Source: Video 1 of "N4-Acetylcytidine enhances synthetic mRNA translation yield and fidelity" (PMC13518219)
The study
The authors make mRNAs in vitro with normal or chemically modified nucleotides, deliver them into cells, and compare how they are translated.

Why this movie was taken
It is a ribosome runoff experiment. Live human U-2 OS cells were transfected with a reporter mRNA and given harringtonine, which blocks new initiation but lets ribosomes already elongating continue. Red: the mRNA, marked by a fluorescent MS2 coat protein that also tethers it to the plasma membrane. Green: scFv-sfGFP bound to SunTag peptides emerging from ribosomes, marking translation sites; mature protein is degraded to lower background. Red and green together look yellow. Four panels, left to right: unmodified, m5C (5-methylcytidine), ac4C (N4-acetylcytidine), m1Ψ (N1-methylpseudouridine). TIRF microscopy, one frame every 10 s for 30 min; per the methods, imaging began 1 min after harringtonine was added. The printed clock runs from 0.0 to 30.0 min. No scale is given.

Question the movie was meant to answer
After initiation is blocked, what happens to the translation signal on single mRNAs over time, and does it depend on the nucleotide used?

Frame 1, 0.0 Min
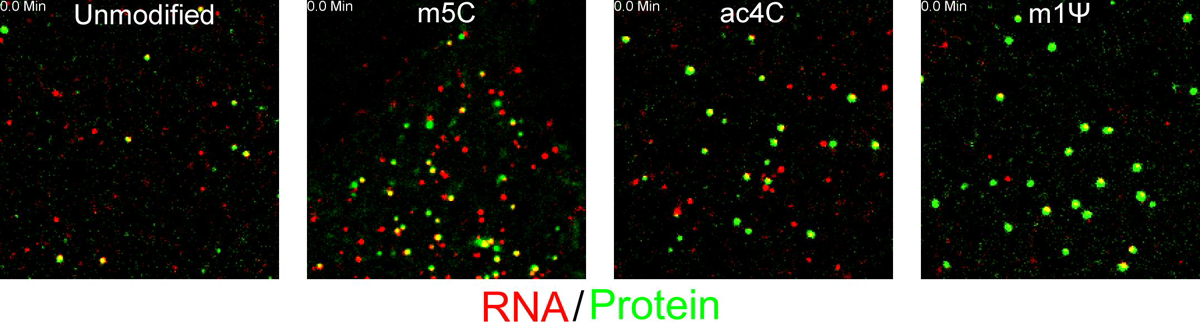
Each tethered mRNA here is a working template at the plasma membrane. Normally ribosomes keep loading at the start codon and move along the coding sequence in a polysome. As SunTag epitopes leave each ribosome's exit tunnel, scFv-sfGFP binds them, so a spot's SunTag brightness roughly reports how much nascent chain its ribosomes hold. In other work, harringtonine traps newly assembled ribosomes near the start codon. Those already elongating should finish, terminate and release their chains, so the rate of SunTag loss will probe elongation; stalled ribosomes would keep their signal.

At clock zero, about a minute into the drug, many polysomes are still loaded. In every panel some mRNAs carry SunTag signal while others show coat protein alone and are probably silent. The m5C cell holds many mRNAs of both kinds, whereas the unmodified field has fewer, smaller translation sites. Most m1Ψ spots, and many ac4C ones, are dominated by SunTag, suggesting heavy ribosome loads. Frequent initiation or slow elongation could each cause that, and one frame cannot separate them; mRNA delivery and display scaling may also differ. SunTag spots without visible mRNA could be translation sites with weak coat-protein signal, or released protein.

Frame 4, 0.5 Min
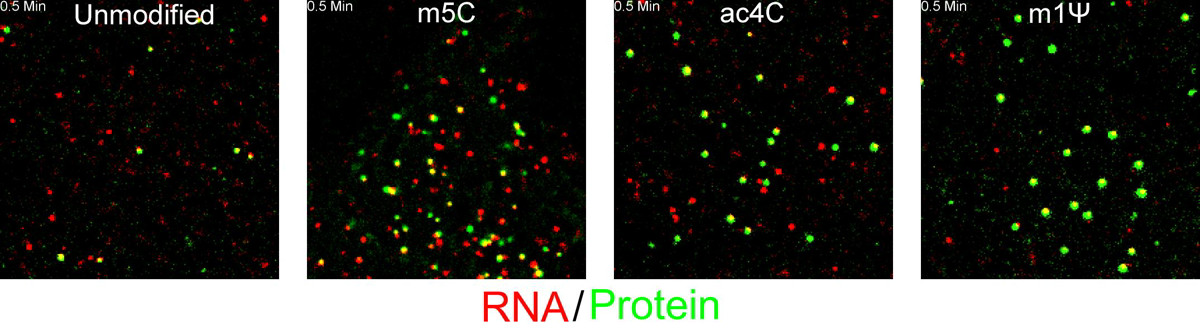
Runoff has barely begun to show: about 1.5 min after harringtonine, most loaded mRNAs still carry their nascent chains. In other human-cell reporters, ribosomes move at roughly 3–5 codons per second, so half a minute covers only about 100–150 codons, probably a small part of a SunTag coding sequence. Ribosomes near the stop codon may be terminating, but those upstream would still be exposing epitopes, which can offset the early loss.

Large m1Ψ and ac4C sites hold their SunTag signal and nearly their positions, as expected for tethered, occupied mRNAs. Most unmodified sites also persist; one small site is no longer seen, but release and movement out of the TIRF layer look alike here. In m5C, many double-labelled sites stay put while several SunTag-only spots shift or come and go, so some are probably untethered polysomes or released protein. No difference in elongation between nucleotides can be read yet.

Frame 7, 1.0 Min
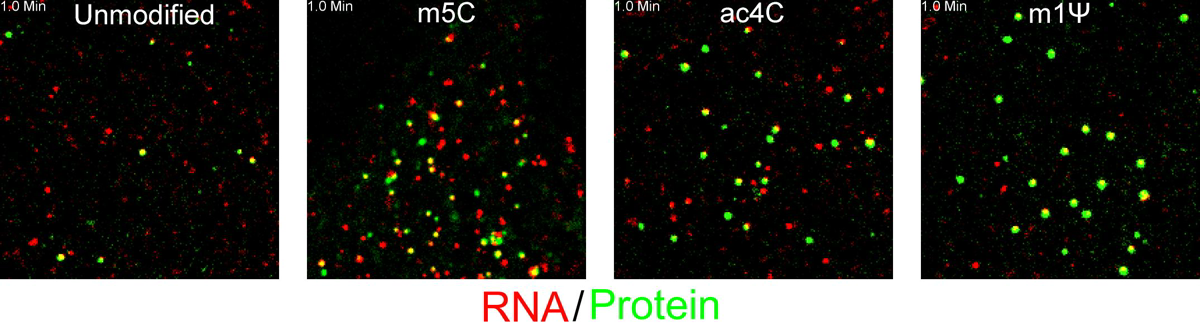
Ribosomes still occupy most of the translating mRNAs about 2 min after harringtonine, so the block on initiation has not yet emptied the polysomes in any condition. At the rates cited earlier, another half-minute adds only 100–150 codons of travel. Early terminations on a heavily loaded mRNA could therefore be masked by chains still gaining epitopes.

The main unmodified sites persist, as do nearly all the large ac4C and m1Ψ sites. In m5C, tethered double-labelled mRNAs keep their SunTag signal in place, while several SunTag-only spots shift or drop out. That mobility again suggests untethered polysomes or released protein, so their disappearance should not be counted as runoff.

Coat-protein signal rises and falls on some steady SunTag sites, and one large m1Ψ site now shows it more clearly. This favours real mRNAs with weak coat-protein signal, at least for such stationary spots. Persistence this early fits either normal elongation or stalling, so the nucleotides cannot yet be ranked.

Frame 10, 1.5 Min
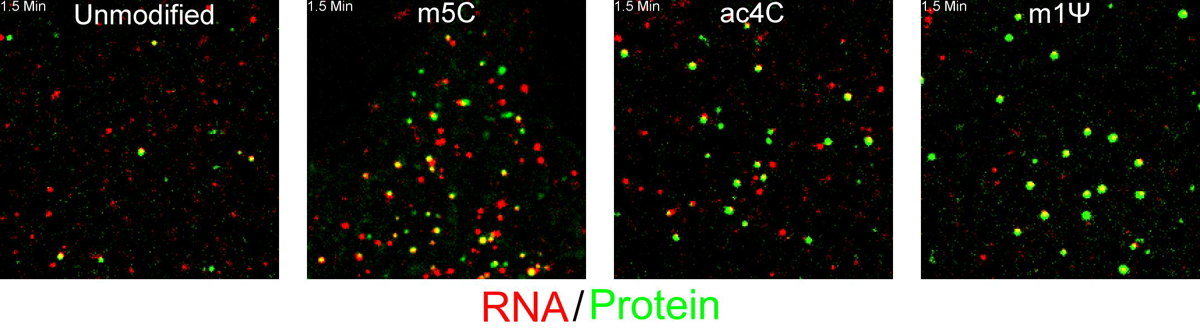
Runoff still has not visibly emptied most polysomes about 2.5 min after harringtonine. The larger ac4C and m1Ψ sites keep strong SunTag signal, and the central unmodified site persists. Two small unmodified sites lying close together look dimmer, as expected if a few ribosomes have terminated, but one drops out and returns, so focus or flicker could explain it equally well.

In m5C, many double-labelled mRNAs hold both signals while SunTag-only particles appear, vanish or smear into short streaks. One comes to lie against a translating mRNA, probably by passing close to it.

Mobility is not confined to m5C: a small m1Ψ SunTag particle wanders, and one large m1Ψ polysome seems to hop. It leaves its place in the same 10 s step in which a similarly bright site appears less than two spot-widths away and stays there, so the same mRNA probably slid along the membrane or swung on its tether. Such jumps can pass for a loss plus an arrival, making tracked, tethered mRNAs the fairer measure of runoff.

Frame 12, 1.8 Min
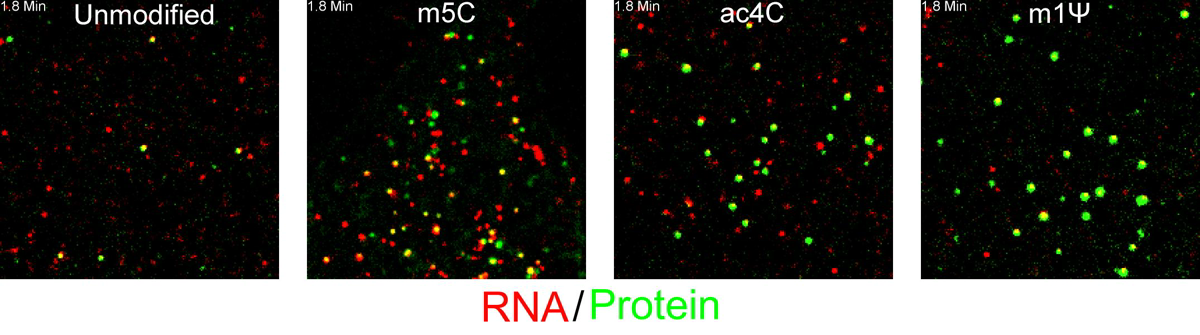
Ribosomes still hold nascent chains on most tracked mRNAs about 2.8 min after harringtonine, so runoff is at most partial in all four conditions. Summed SunTag is perhaps 15–20% lower on unmodified and m5C mRNAs and almost unchanged on ac4C and m1Ψ, too small a gap to trust yet. Unmodified mRNA offers one possible early case: of the two neighbouring sites, one loses its SunTag signal while faint coat protein remains beside it, as complete runoff would look. Its partner brightens slightly, however, so small movements of the pair could look the same. The central unmodified site persists.

ac4C and m1Ψ mRNAs keep most of their large sites. One m1Ψ site brightens within 10 s, but only back to about its earlier level, so axial movement is likelier than chain growth or a second polysome.

In m5C, silent mRNAs gather into an elongated patch, probably through crowding or motion along the membrane. A bright SunTag particle also appears to separate from a translating mRNA near the cluster, suggesting they were only passing neighbours. Most double-labelled mRNAs keep both signals.

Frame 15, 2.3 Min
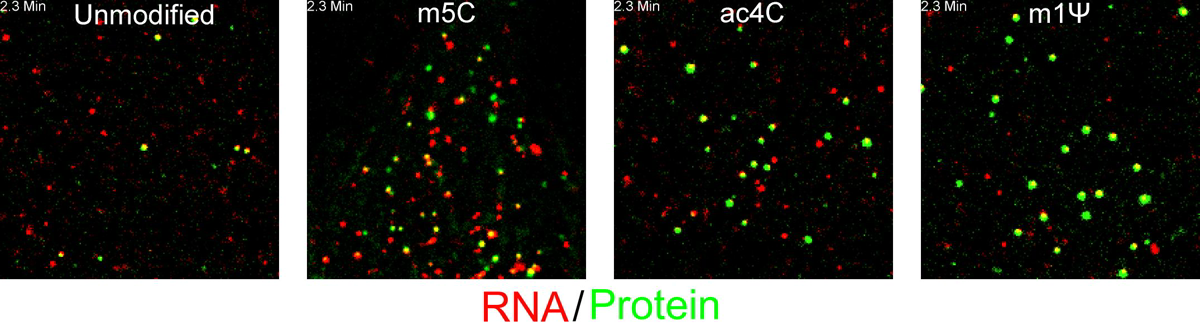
The first sign of runoff is now in the totals rather than in any single mRNA, about 3.3 min after harringtonine. Summed SunTag is down by roughly a third on unmodified mRNAs and a quarter on m5C, but by less than a tenth on ac4C and m1Ψ. Most tracked mRNAs still hold nascent chains, so part of the early loss is dimming. At the rates cited earlier, the last ribosomes to start could by now have covered roughly 600–1,000 codons, although the coding-sequence length is not given.

The suspected unmodified runoff does not hold up: both neighbouring mRNAs again show SunTag alongside coat protein. Reloading is unlikely with initiation blocked, so the earlier loss was probably axial movement or flicker. A small unmodified site at the cell's margin fades over several frames and is a weaker candidate.

The large ac4C and m1Ψ sites mostly persist. In m5C, the patch of silent mRNAs splits into separate spots and then compacts, so it is probably a loose group. A bright SunTag particle moves back and forth there without visible mRNA. Few unmodified sites are present, so the ranking is only a hint.

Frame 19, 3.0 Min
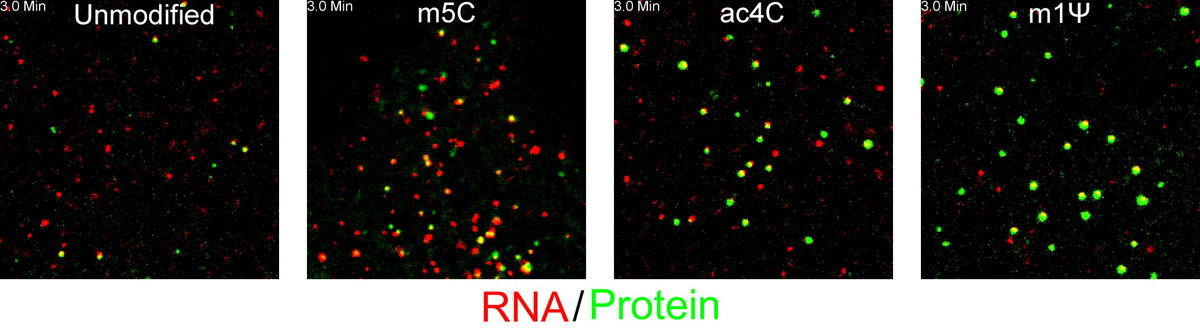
Runoff is clearly under way on unmodified and m5C mRNAs about 4 min after harringtonine, whereas ac4C and m1Ψ have barely started. Summed SunTag is about 40% lower on unmodified and m5C, 10% lower on ac4C and unchanged on m1Ψ; about three-quarters of the m5C sites are still detectable. At the rates cited earlier, the last ribosomes could have covered roughly 700–1,200 codons. In m5C, several stationary double-labelled sites drift from SunTag-rich toward coat-protein-dominated over several frames, as partial runoff on retained mRNA would look.

The central unmodified site, steady until now, dims and vanishes within about 20 s. SunTag and coat protein fall together, so the whole mRNA probably detached or left the TIRF layer; runoff should leave the mRNA behind. The neighbouring unmodified pair stays loaded.

ac4C and m1Ψ keep nearly all their large sites, several now with clearer coat protein, which strengthens the view that these are tethered mRNAs. In m5C, a SunTag-only particle lingers beside a translating mRNA, then vanishes while its neighbour remains, so that loss is not runoff.

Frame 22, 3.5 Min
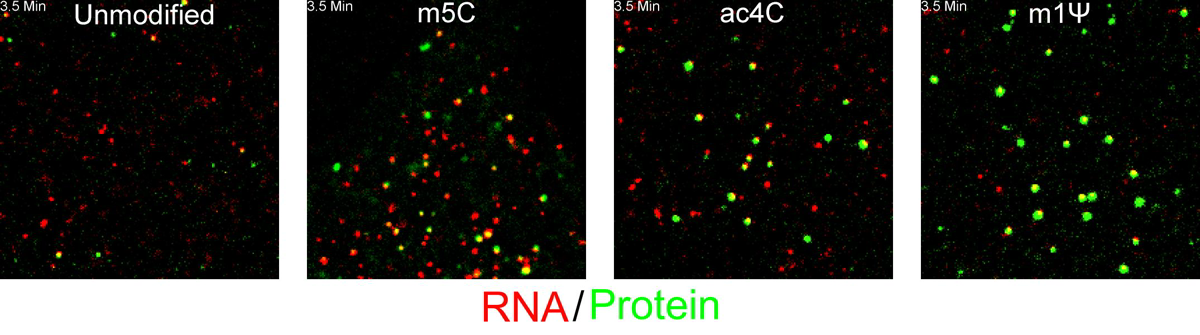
Ribosomes are now finishing on individual unmodified mRNAs, about 4.5 min after harringtonine, and summed SunTag there is about half its starting level. m5C has lost about 40% and ac4C about 20%, while m1Ψ is essentially unchanged. In the unmodified pair, one mRNA loses its SunTag within 10 s and keeps faint coat protein in place. A SunTag-only particle appears nearby in the same frame and moves off; it could be freed protein, an escaping polysome or a passer-by. Its partner stays put with less SunTag relative to coat protein. Another unmodified site, near the upper edge, also shifts toward coat protein. The pair has flickered before, so the loss must last to count.

In m5C, two stationary mRNAs shift from mixed signal toward coat protein, and the upper of two touching sites loses its SunTag while its partner keeps it. A streaking SunTag particle stops beside coat-protein signal, probably an arriving polysome or a chance encounter.

In ac4C, several small sites of the central group dim or become mixed; the large ones, like nearly all those of m1Ψ, stay bright. Slower elongation is possible, but more ribosomes per mRNA would also delay visible loss.

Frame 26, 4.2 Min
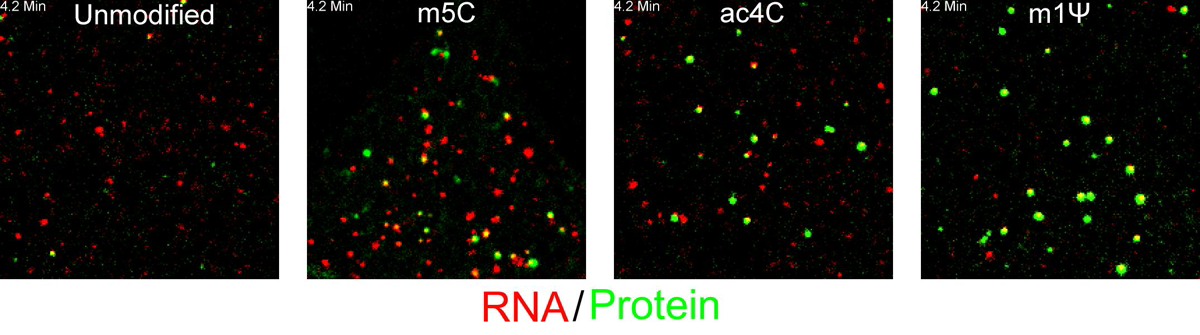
Ribosomes complete runoff on both mRNAs of the unmodified pair, about 5.2 min after harringtonine. The second loses its SunTag over about 30 s, and both coat-protein spots remain side by side without it, as expected when ribosomes terminate and leave tethered templates. Summed unmodified SunTag is down to about a third, with one clear translation site left near the cell's lower margin. Its neighbour there disappears in both signals, so departure is likelier for that one. At the rates cited earlier, the last to start could have covered roughly 900–1,600 codons.

m5C is draining nearly as fast: a little over half of its sites and half of its SunTag remain. One stationary m5C mRNA goes from mixed signal to coat protein alone over two or three frames and stays so, and a second declines partway, while the brightest lower sites stay loaded.

In ac4C, several small sites in the central group dim or become coat-protein-dominated, and about two-thirds of the SunTag remains. m1Ψ keeps more than nine-tenths. Heavier ribosome loads could contribute to that contrast, as well as slower elongation.

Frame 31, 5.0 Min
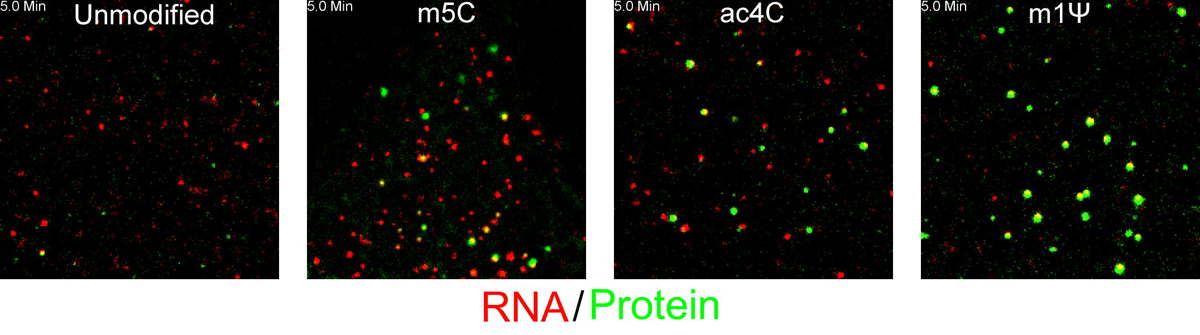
About 6 min after harringtonine, ribosomes have left most unmodified and m5C mRNAs and are leaving ac4C, while m1Ψ has hardly emptied. Fewer than half of the m5C translation sites remain, although almost as many m5C mRNAs are visible as before, so most of this loss is termination rather than departure. One stationary mRNA in the lower group shifts gradually from mixed signal toward coat protein, and a small site on the left also dims; a handful of strong lower sites still hold both signals. A bright SunTag particle comes alongside the small left site and is gone within about 20 s, so it was probably a passing polysome.

The last clear unmodified translation site persists near the lower margin. In ac4C, about half of the SunTag and two-thirds of the sites remain: a central site dims, and a lower one loses SunTag and coat protein together, which fits departure better than runoff. m1Ψ still has about nine-tenths of its SunTag. Heavy loading makes partial loss harder to see, but should not by itself extend the last ribosome's transit, so slow or queued ribosomes become likelier there.

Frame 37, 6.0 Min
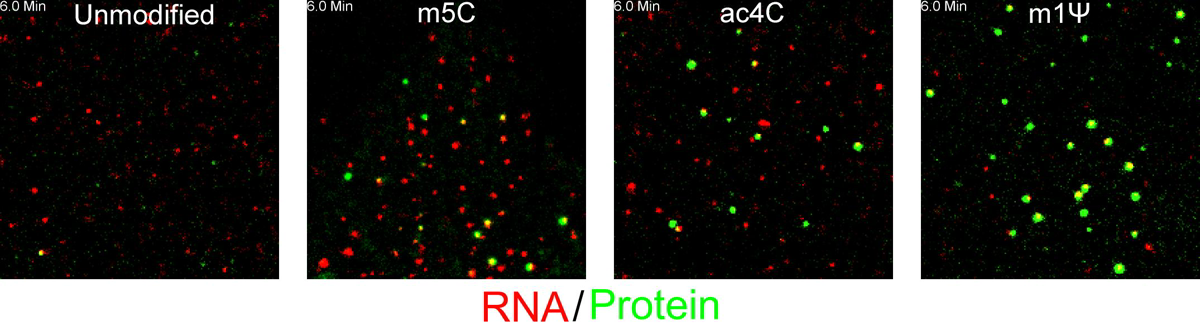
Ribosomes continue to clear in different proportions about 7 min after harringtonine: ac4C is down to about half of its starting SunTag and m5C to little more than a third, while m1Ψ keeps almost nine-tenths. At the rates cited earlier, the last to start could have covered roughly 1,250–2,100 codons, so well-loaded mRNAs are increasingly hard to explain by unhindered elongation, unless the coding sequence is long.

In m5C, the small left site keeps its mRNA while its SunTag share declines over most of the minute, a good runoff candidate. A brighter double-labelled site above it fades within about 30 s, but its coat-protein signal falls too, so departure or mRNA loss may contribute. Another double-labelled site emerges and stays; with initiation blocked, it probably moved into the TIRF layer. A few strong lower m5C sites remain loaded.

The single unmodified site persists, so some ribosomes there are also slow to finish. ac4C loses one small SunTag site within 10 s, too abruptly to assign to runoff. Its remaining large sites, and nearly all those of m1Ψ, stay bright, keeping slow or stalled ribosomes plausible.

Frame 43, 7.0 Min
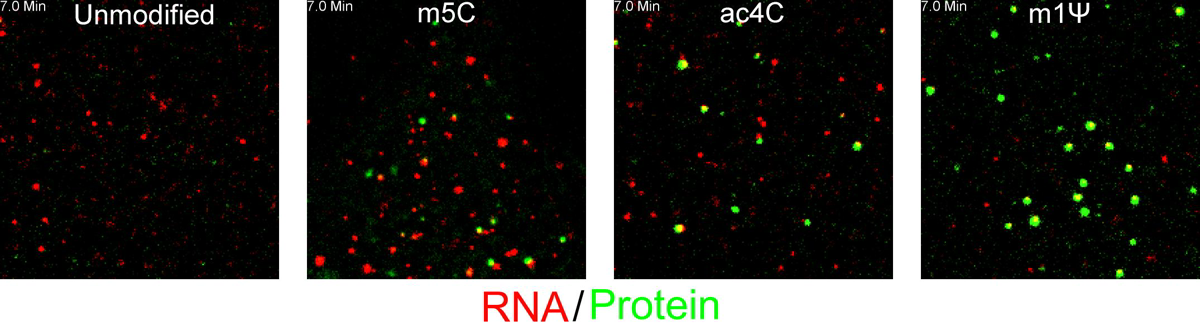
The last clear unmodified polysome loses its nascent-chain signal about 8 min after harringtonine. Near the lower cell margin, SunTag falls to background over roughly 30 s, most of it in one 10 s step, while coat protein stays equally bright at the same place. Ribosomes releasing their chains on a retained mRNA would look like this. So steep a drop after minutes of steady signal is unusual for ribosomes finishing one by one, so the loss has to last before it counts as complete runoff, and it is only one mRNA.

In m5C, the small left site still shows fluctuating SunTag, so it is not yet empty. Another small double-labelled site dims in both signals, leaving runoff and departure unresolved. A few stronger sites stay loaded, while the bright SunTag-only particle breaks into moving pieces and vanishes, probably mobile polysomes or released protein.

ac4C loses small sites but retains its large ones; the large lower-left site gains coat protein when a neighbouring mRNA moves against it. m1Ψ loses one site left of its central group too abruptly to assign to runoff; the rest remain bright, so delayed ribosome clearance there becomes likelier.

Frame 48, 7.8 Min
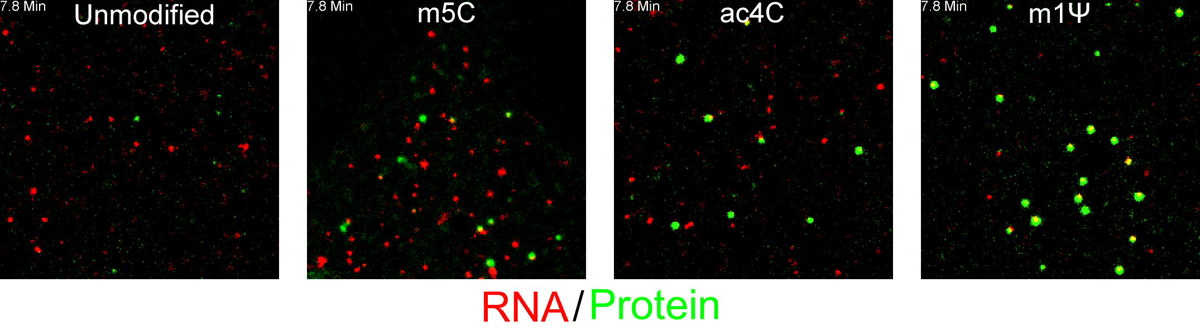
Ribosomes begin to leave m1Ψ mRNAs as well, about 8.8 min after harringtonine: summed SunTag there, nearly flat until now, falls to about three-quarters, and about a quarter of the m1Ψ sites are gone or faint. One site right of the central group shrinks and becomes mixed with coat protein, as partial runoff on a retained mRNA would look; the central sites remain bright.

One stationary central m5C mRNA goes from mixed signal to coat protein within about 20 s, fitting termination with the template retained. A site near the lower edge drifts the same way, whereas the small left site keeps a SunTag trace and a few strong sites stay loaded. One SunTag particle lingers beside a silent mRNA at the left, probably as a neighbour.

The unmodified mRNA near the lower margin stays in place almost without SunTag, but a faint signal returns for a single frame, so its runoff is not yet certain. A SunTag spot that turns up beside other unmodified mRNAs more likely arrived than marks renewed initiation.

ac4C's large lower site loses its coat-protein signal because the mRNA lying against it moves off to one side; the SunTag site itself is unchanged.

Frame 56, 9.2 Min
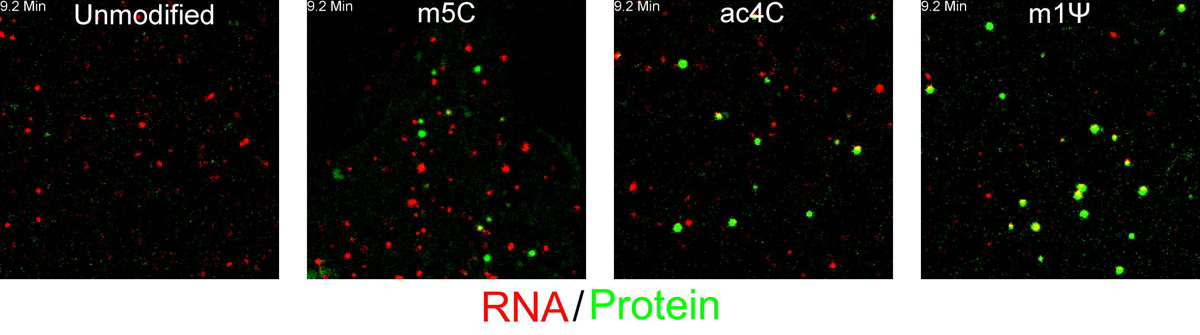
Slow runoff now reaches better-loaded polysomes, about 10.2 min after harringtonine. m1Ψ has lost about a third of its SunTag and of its sites, most of that in the last two minutes; ac4C holds a little under half of its starting signal and is no longer falling quickly. At the rates cited earlier, unhindered ribosomes could have covered about 1,800–3,100 codons, so lasting signal increasingly suggests slowed, queued or stalled ribosomes.

Unmodified mRNAs remain as coat-protein spots without lasting SunTag. The SunTag spot beside them disappears by the next shown frame, supporting a passing particle rather than renewed initiation.

In m5C, a SunTag-rich site near the upper centre shrinks gradually, consistent with partial runoff, although its mRNA is not clearly resolved. Another strong double-labelled site to its right fades in both signals, so departure or axial movement remains possible. The bright left SunTag particle wanders away.

One upper ac4C site becomes dimmer and mixed, but its other large sites persist. The m1Ψ site right of the central group keeps shrinking toward coat protein, and another beside the upper central site becomes mixed and then faint, strengthening the case for partial runoff; one on the left disappears altogether.

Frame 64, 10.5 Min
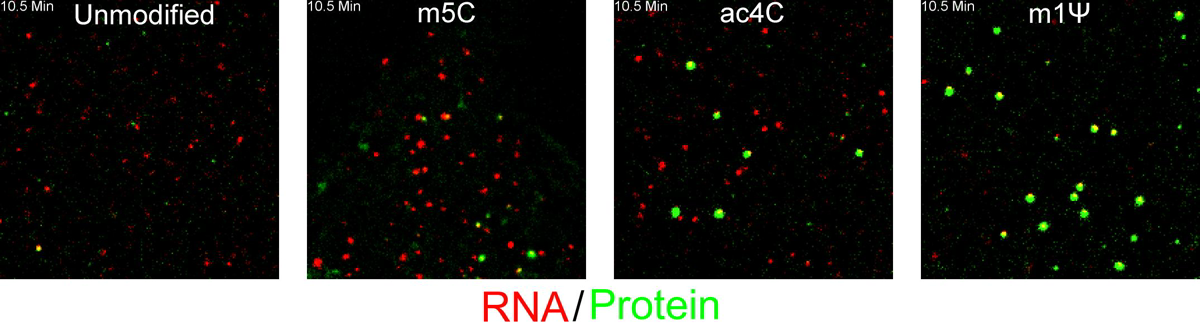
One m1Ψ polysome now completes what looks like true runoff, about 11.5 min after harringtonine. The site right of the central group, shrinking since about 7 min, loses its last SunTag by 9.5 min while its coat-protein spot stays, flickering, at the same place. m1Ψ ribosomes there were therefore slow to finish, not permanently stalled. Most other m1Ψ sites remain, one of them again with strong SunTag.

In m5C, one upper-central mRNA goes over about half a minute from mixed signal to mostly coat protein, as expected when most ribosomes have terminated. The SunTag-rich pair beside it shrinks to one small mixed spot. Several double-labelled sites near the lower edge remain loaded. Small ac4C sites drop out, some abruptly, but every large site persists. At the cited rates ribosomes could have covered about 2,100–3,500 codons, making slow, queued or stalled ribosomes more plausible for those left.

The unmodified mRNA near the lower margin regains SunTag over about half a minute, at the same, continuously visible coat-protein spot. Its earlier loss was therefore not complete runoff, unless the initiation block leaks or another loaded mRNA moved on top of it; a change in depth should have altered the coat protein too.

